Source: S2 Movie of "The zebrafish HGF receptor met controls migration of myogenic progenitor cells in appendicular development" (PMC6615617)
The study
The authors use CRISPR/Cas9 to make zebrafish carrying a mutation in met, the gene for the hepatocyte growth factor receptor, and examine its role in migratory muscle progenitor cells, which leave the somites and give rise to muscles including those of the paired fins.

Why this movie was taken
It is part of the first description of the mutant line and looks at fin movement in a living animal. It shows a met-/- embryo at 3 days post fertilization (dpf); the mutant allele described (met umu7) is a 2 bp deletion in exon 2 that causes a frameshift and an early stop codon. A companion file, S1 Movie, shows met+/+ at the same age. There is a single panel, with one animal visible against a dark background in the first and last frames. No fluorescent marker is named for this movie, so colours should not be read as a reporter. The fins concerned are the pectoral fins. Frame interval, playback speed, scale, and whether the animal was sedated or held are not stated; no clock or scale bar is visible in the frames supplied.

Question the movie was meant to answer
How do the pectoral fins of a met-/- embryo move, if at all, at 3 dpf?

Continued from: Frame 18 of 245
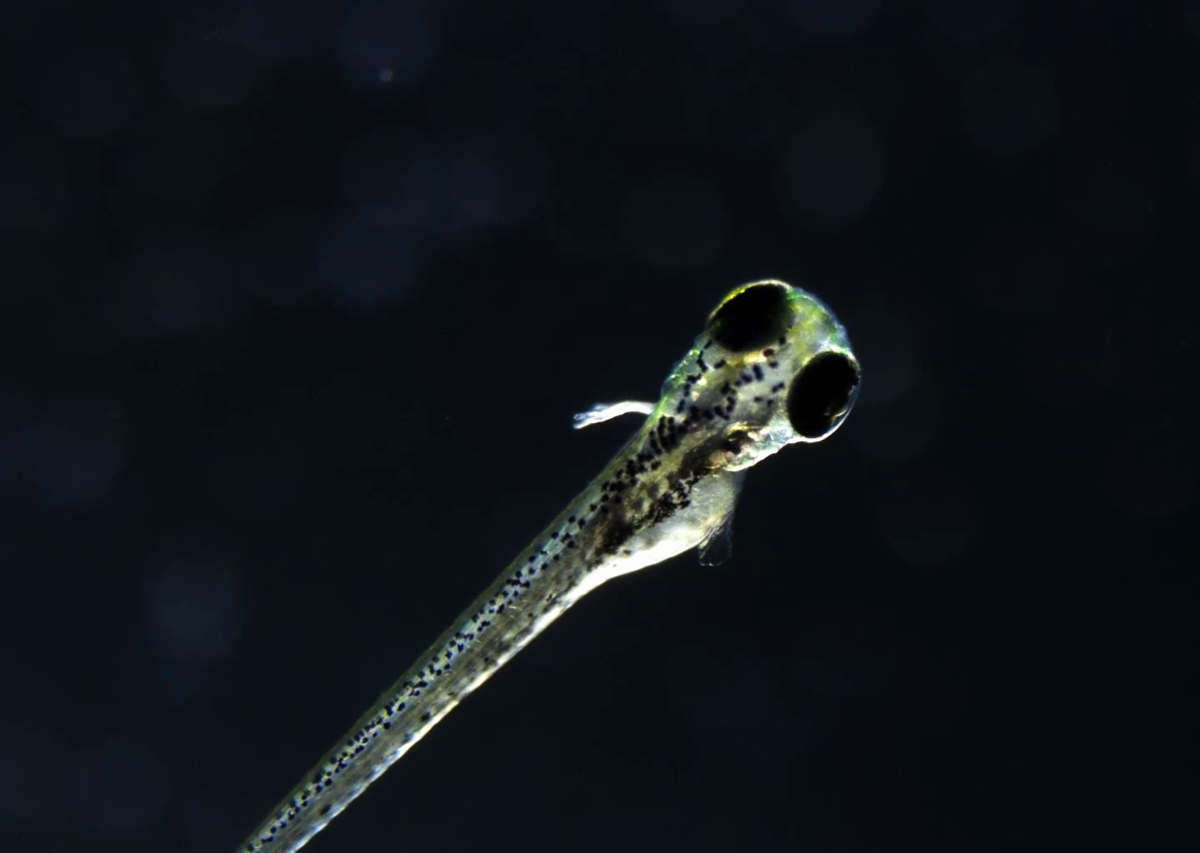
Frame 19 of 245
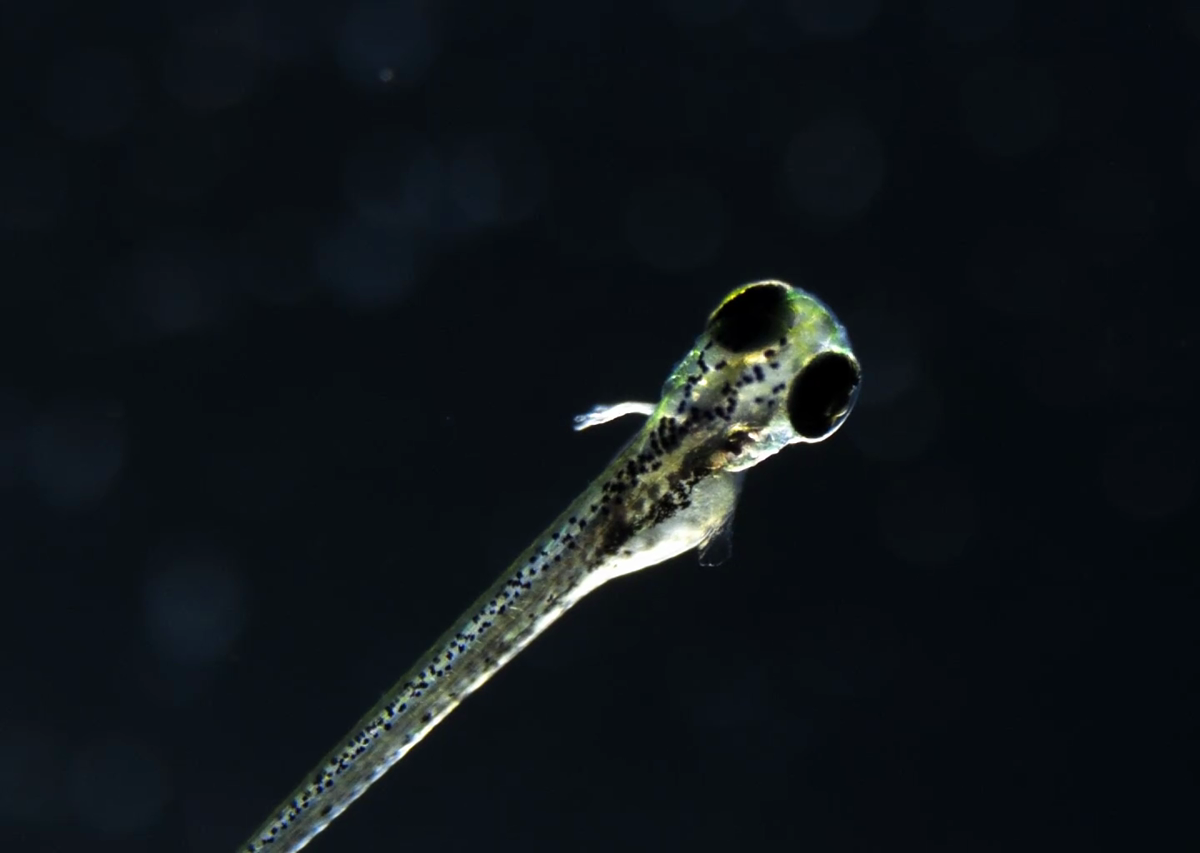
The embryo rests through this step: the extended pectoral fin keeps its shoulder angle, bend and crumpled outer fold, the thin fold beside the yolk keeps its outline, and the trunk stays straight. The body now holds its place almost exactly, with no tail beat reaching the visible trunk after the small earlier nudge. This fits a passive disturbance better than the start of swimming.

The extended fin also came through that nudge without a corrective stroke. That is weak evidence about its muscle, because such a slight shift may not be enough to trigger a motor response even in a normal larva. With the somite-derived trunk muscle still silent, missing fin muscle, a pause between bouts and sedation all remain possible.

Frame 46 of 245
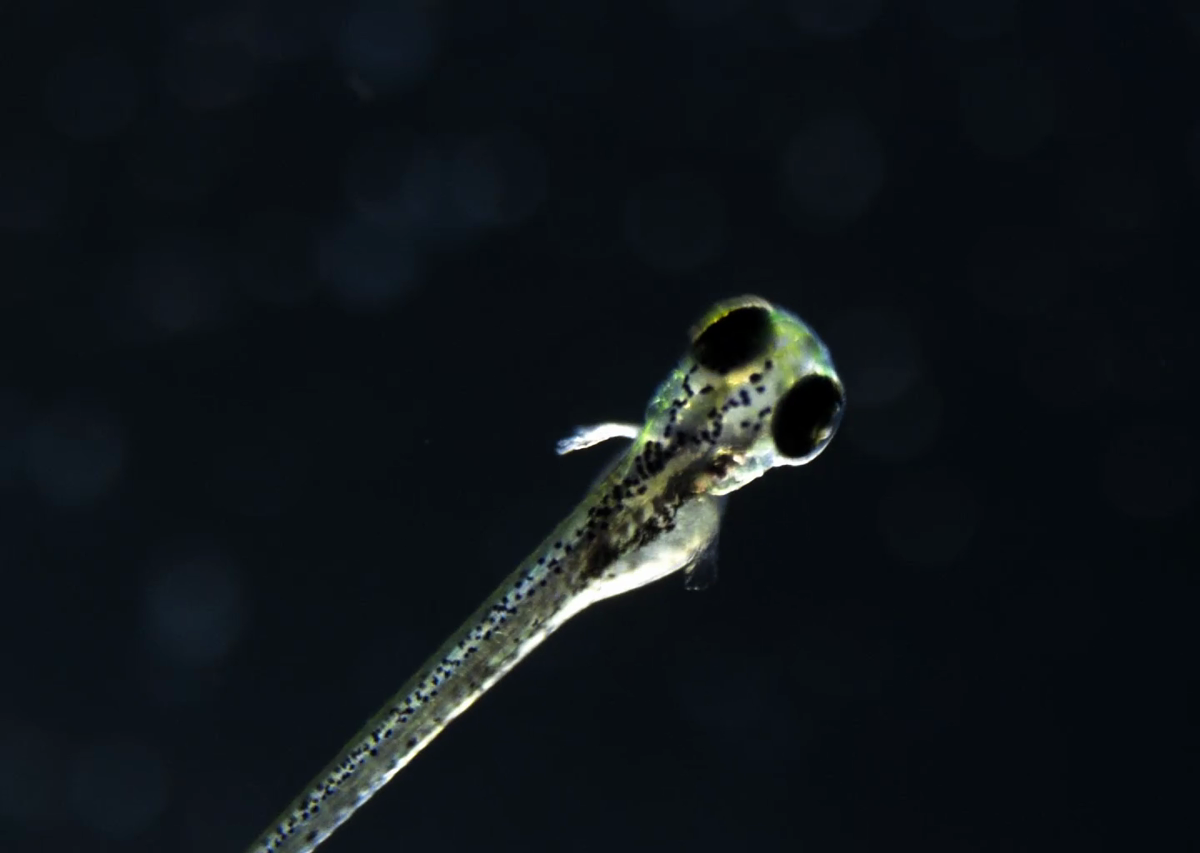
The embryo is being shaken from outside, and its fins ride along passively. It rests until frame 33; then the distant particle jumps in steps at frames 34, 37–38 and 44, the first by about a quarter of an eye length, and holds still between them. The head and trunk follow each step in the same direction and by nearly the same amount, arriving about one frame later, with the rear of the visible trunk lagging the head. A particle that leads the animal and stops dead between jumps is most likely fixed to the dish, so the dish or mount is probably being moved and the body towed after it. No bend travels along the trunk, so somite-derived muscle need not be contracting.

The extended pectoral fin keeps its angle to the flank within a degree or two through every jerk, and the fold beside the yolk keeps its place. Normal larvae beat the pectoral fins alternately in slow swimming and hold them against the body in fast swimming (PMC4097112); neither is seen. The animal has now been disturbed without raising a fin stroke, which fits fins without working muscle but also an animal that has not yet responded.

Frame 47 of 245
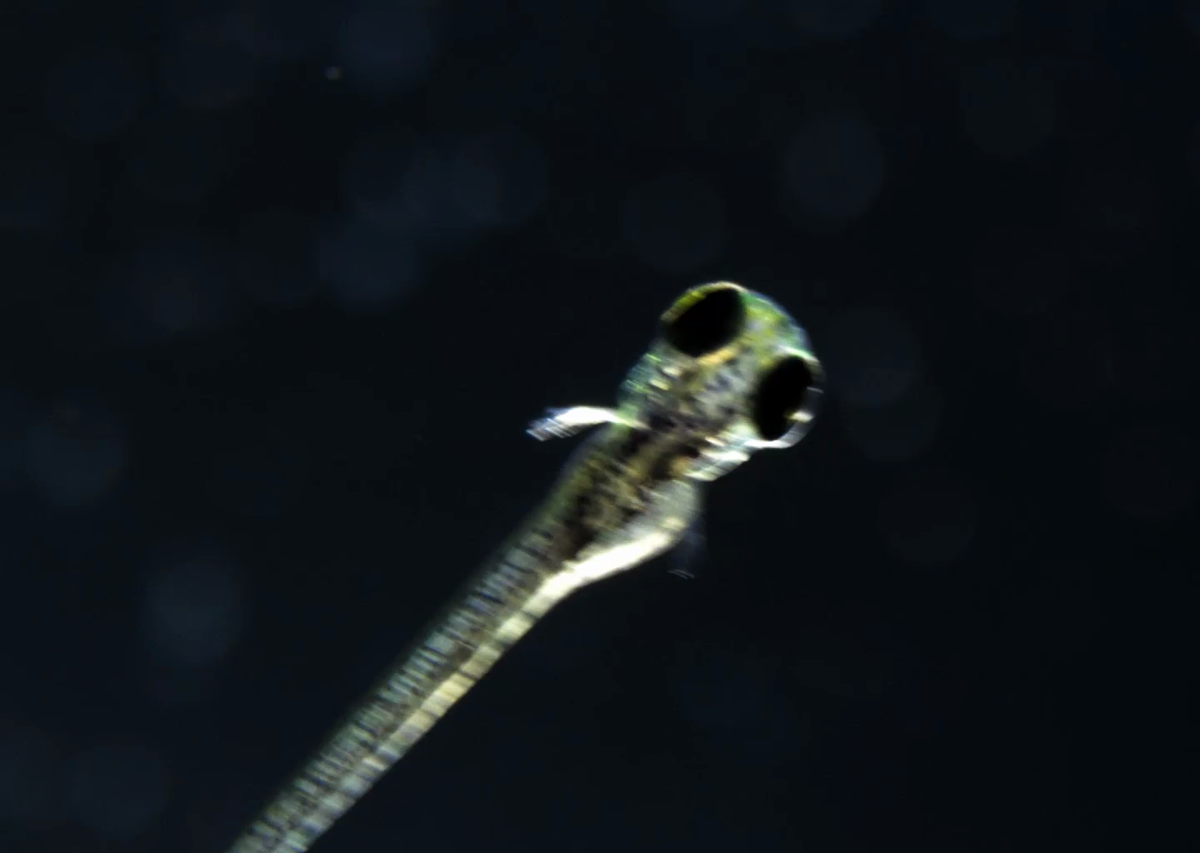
The embryo is jerked abruptly, mostly sideways toward its extended fin with no forward gain, and the push comes from outside it. The distant particle moves the same way and farthest, by nearly half an eye length, the head somewhat less, and the rear of the visible trunk least, so the body turns slightly while the trunk stays nearly straight. Particle first, then head, then rear is the order expected if the dish is moved and the body is dragged after it; a tail beat would not move the particle.

The extended pectoral fin goes with the shoulder, its angle to the flank and its bend almost unchanged despite the largest disturbance so far. That fits a fin without working muscle, but somite-derived muscle is not shown to be active either, so absent motor drive or sedation remains possible. Motion blur hides the thin fold beside the yolk too well to judge a stroke there.

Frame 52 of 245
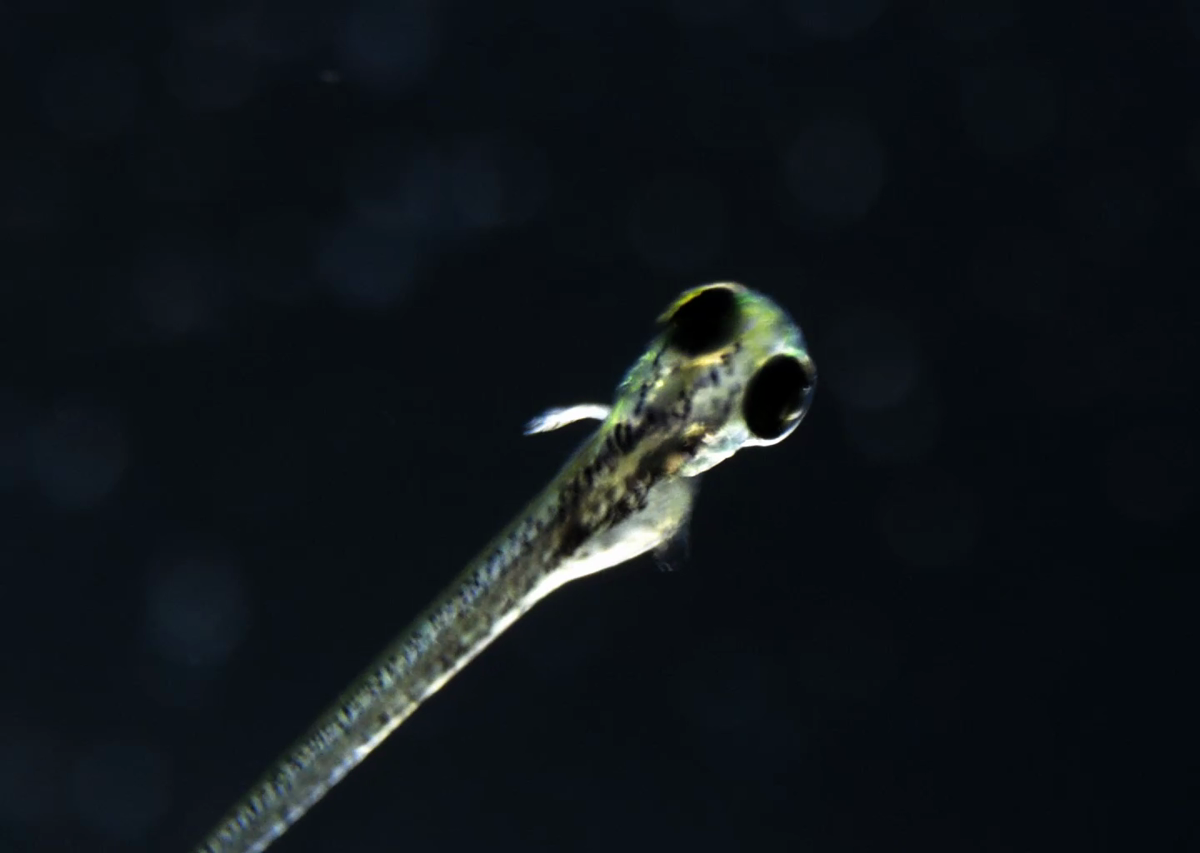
The embryo is still being carried by movement of its surroundings. Between frames 47 and 48 the rear of the visible trunk catches up with the head, which had been displaced farther, and both then settle close to the distant particle's new offset. The particle creeps back a little over frames 49 to 51 while the body hardly moves, then jumps again toward the extended-fin side at frame 52. The trunk blurs crosswise in that frame and the body has not yet followed. No bend runs along the trunk, so contraction of somite-derived muscle is not needed to explain either jerk.

The extended pectoral fin keeps its shoulder angle and curve through both jerks and the pause, and the thin fold beside the yolk, sharp again once the body settles, hangs in place without a stroke. Repeated mechanical disturbance without a fin response fits fins lacking functional muscle, but the trunk has not clearly responded either, so an unresponsive or sedated animal would look the same.

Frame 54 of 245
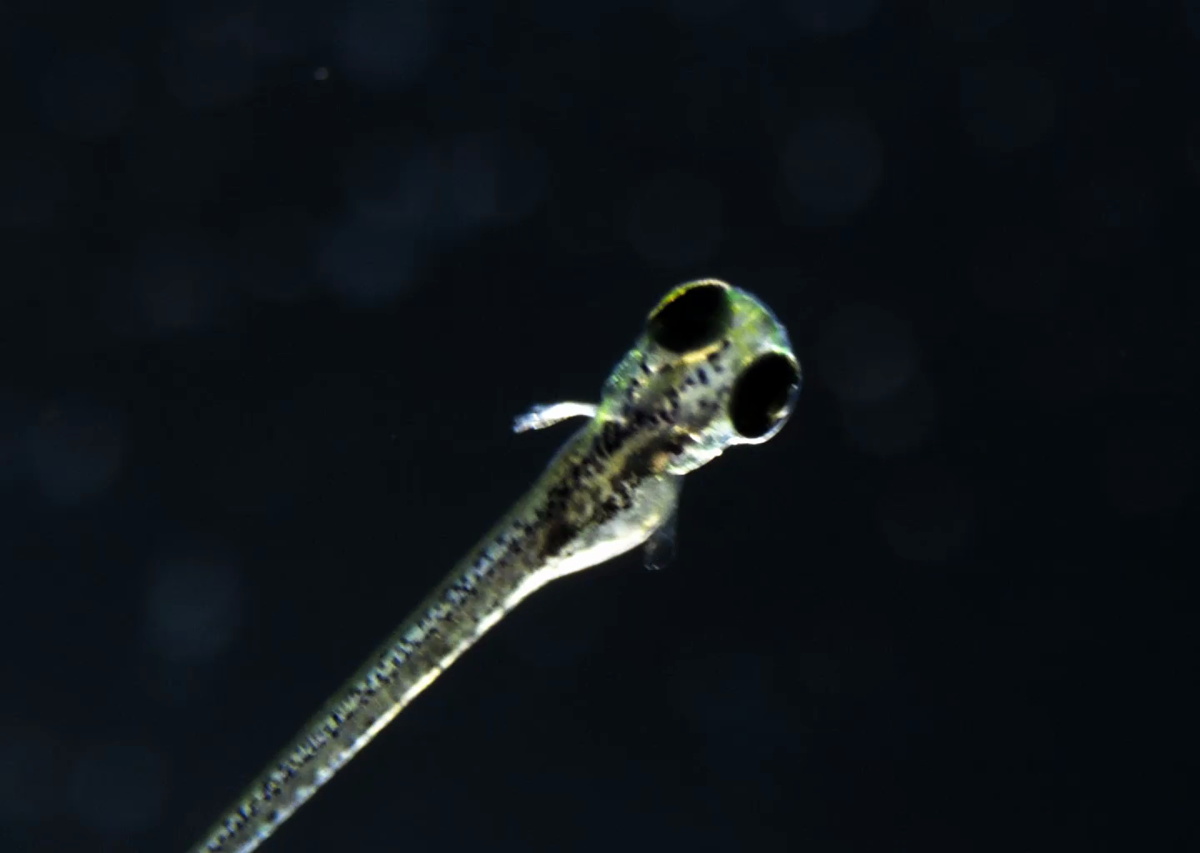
The embryo follows the jerk of frame 52 a frame or two late, head first and rear second. By frame 53 the head has moved toward the extended-fin side while the rear of the visible trunk has hardly moved that way; by frame 54 the rear swings to that side and partly catches up. The distant particle made most of its jump before this and has nearly stopped by frame 54. The brief turning of the body is therefore explained by a body dragged along unevenly, without contraction of somite-derived muscle.

The extended pectoral fin follows the shoulder, with its angle and curve unchanged and its crumpled outer fold simply regaining sharpness. The thin fold beside the yolk moves with the flank without a clear stroke. Both fins stay passive under repeated rocking, which fits fins without working muscle, but nothing here shows that the animal was sending motor commands.

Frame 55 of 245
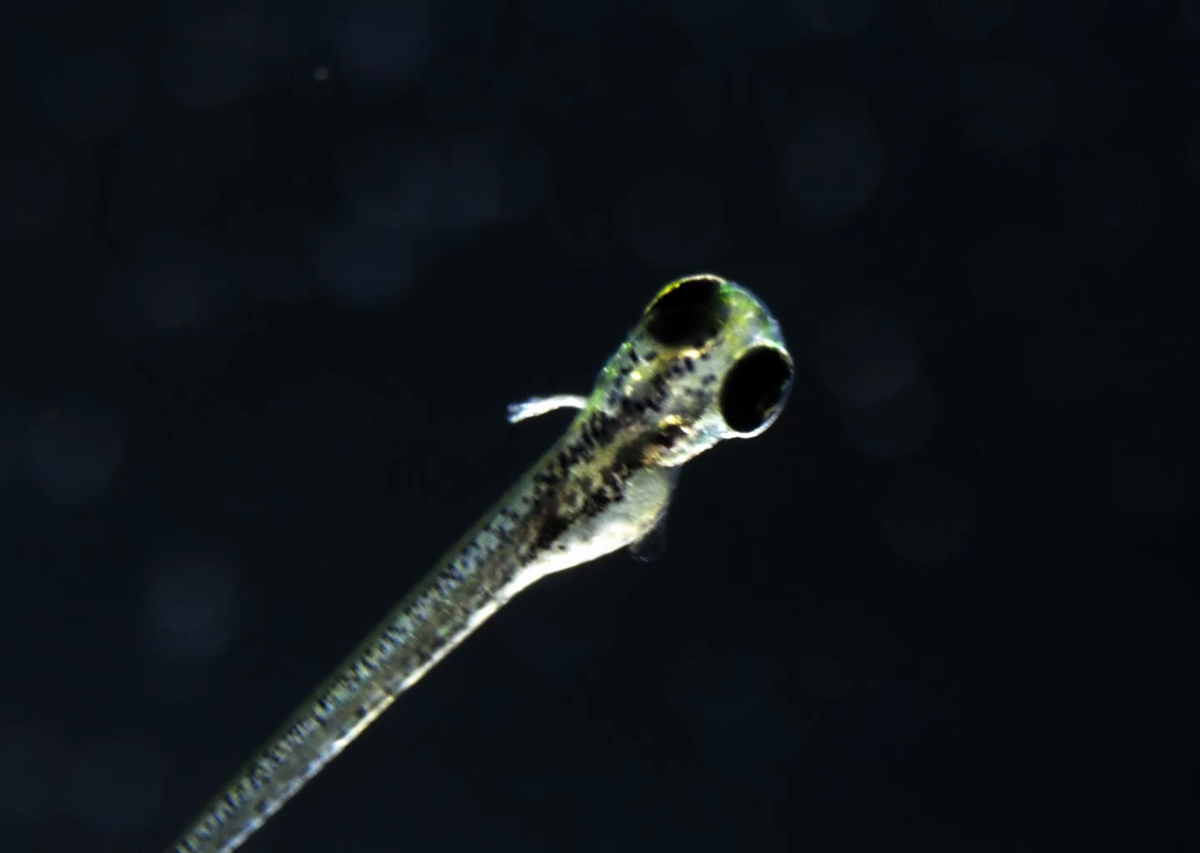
The embryo keeps moving although its surroundings have stopped. The head and the rear of the visible trunk swing together by about an eighth of an eye length toward the extended-fin side, and the body rolls slightly, since the pigment pattern shifts and the bulge of flank behind the fin base is lost from view. The distant particle stays put, so this step is not a further shift of the dish. It brings the body level with the distance the particle had already travelled, so a held body springing back into place, or water still moving after the jerk, is the simplest cause. A tail beat outside the field could do the same, but the visible trunk shows no bend.

The extended pectoral fin is carried at the shoulder with its angle and curve kept. Its slight foreshortening and partly hidden base fit the roll better than a stroke, and the thin fold beside the yolk just follows the flank. The fins remain passive, and the movie still lacks a clear sign that the animal itself is active.

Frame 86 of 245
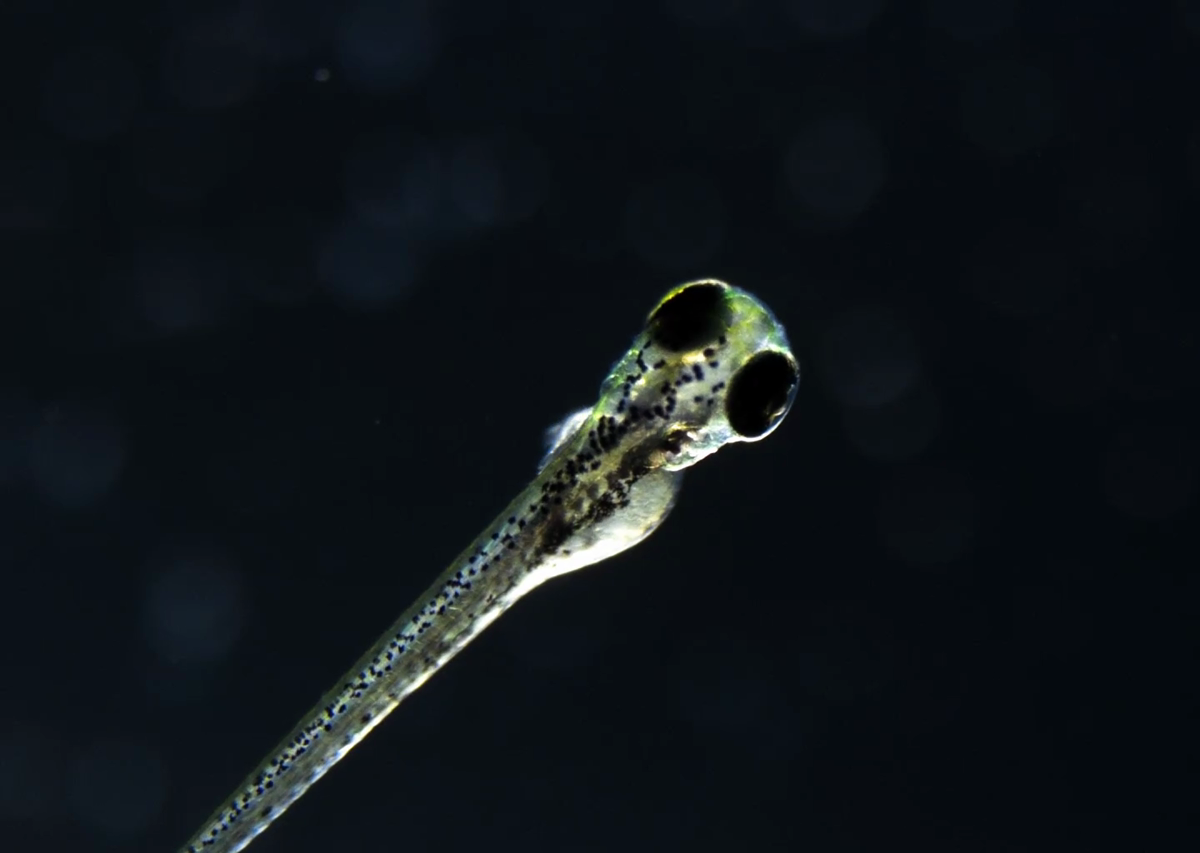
The embryo folds both pectoral fins against its body, the first movement of a fin relative to the flank, and the near one then flutters there. Between frames 57 and 60 the near fin turns its blade broadside, swings tailward and drops from about 37° to under 10° from the flank, and the thin fold beside the yolk vanishes over the same frames. The body meanwhile swings from side to side about every five to six frames, each swing smaller than the last and nearly gone by frame 80, as a held body or sloshing water would ring after a knock. The fin stays folded as this dies away, so the swing is not what holds it.

From about frame 62 the outer part of the near fin bulges from the flank and flattens again every three to four frames, for example open at 83, closed at 84–85 and open at 86. Adductor contraction could fold and hold both fins, since normal larvae hold them against the body in fast swimming (PMC4097112), which would mean some progenitors reached the bud without Met. Water driven tailward could press down and flutter fins that have no muscle. The strokes are far smaller than in the met+/+ movie, where both fins sweep widely in turn.

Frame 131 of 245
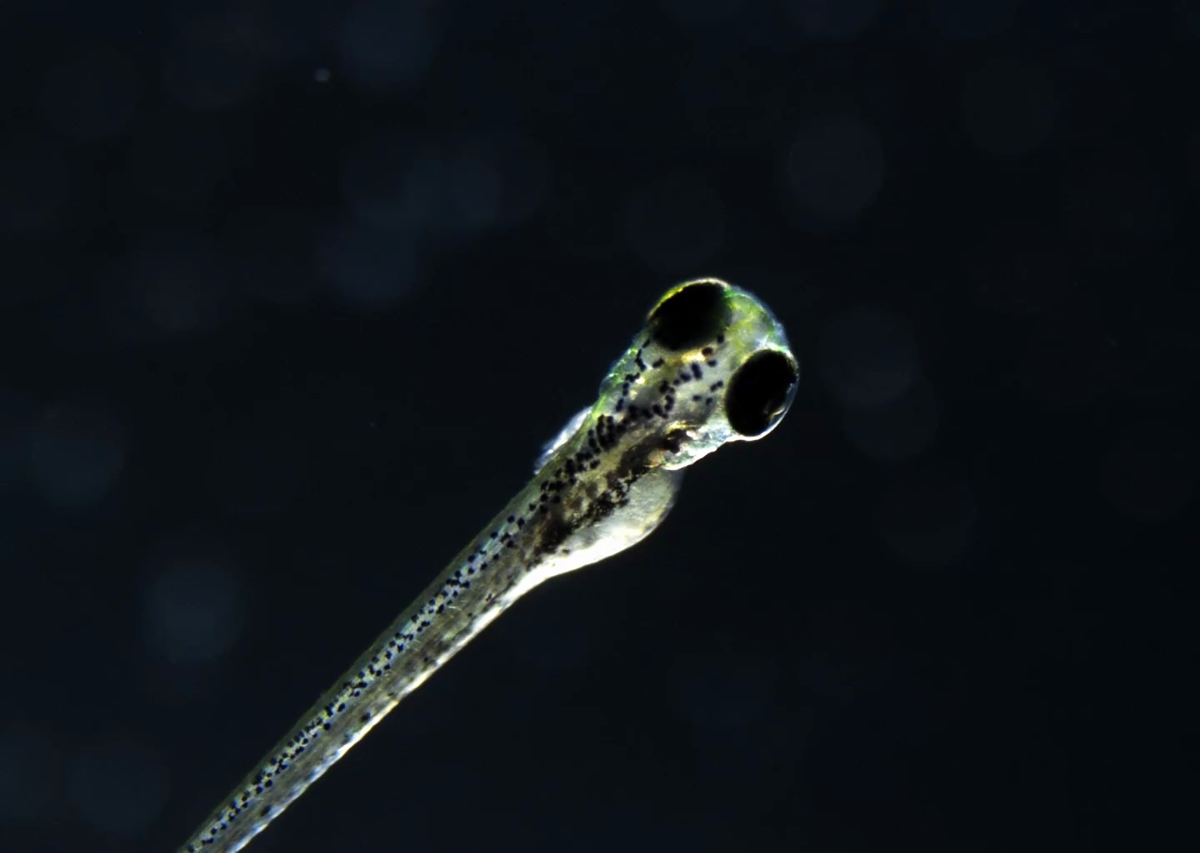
The near pectoral fin has fluttered without a break since the last note, still folded at about 5–13° from the flank. The fin bulges at frame 127, flattens through 128 and 129, opens at 130 and is closing again at 131, a period of about three frames, although sampling this coarse could disguise the true beat rate; normal larval fins beat at about 30 per second (PMC4097112).

The fin's rhythm does not follow the remaining tremor of the body, so body motion is not driving the stroke. Whether muscle or water drives it is still open: the distant particle is probably fixed to the dish and cannot report a current. Working fin muscle would have to keep the fin adducted and open it only slightly, whereas the fins of the met+/+ embryo sweep from the trunk to well forward, left and right in turn. If there is muscle here, it is delivering a much smaller stroke. The other fin remains out of view, so left-right alternation cannot be judged.

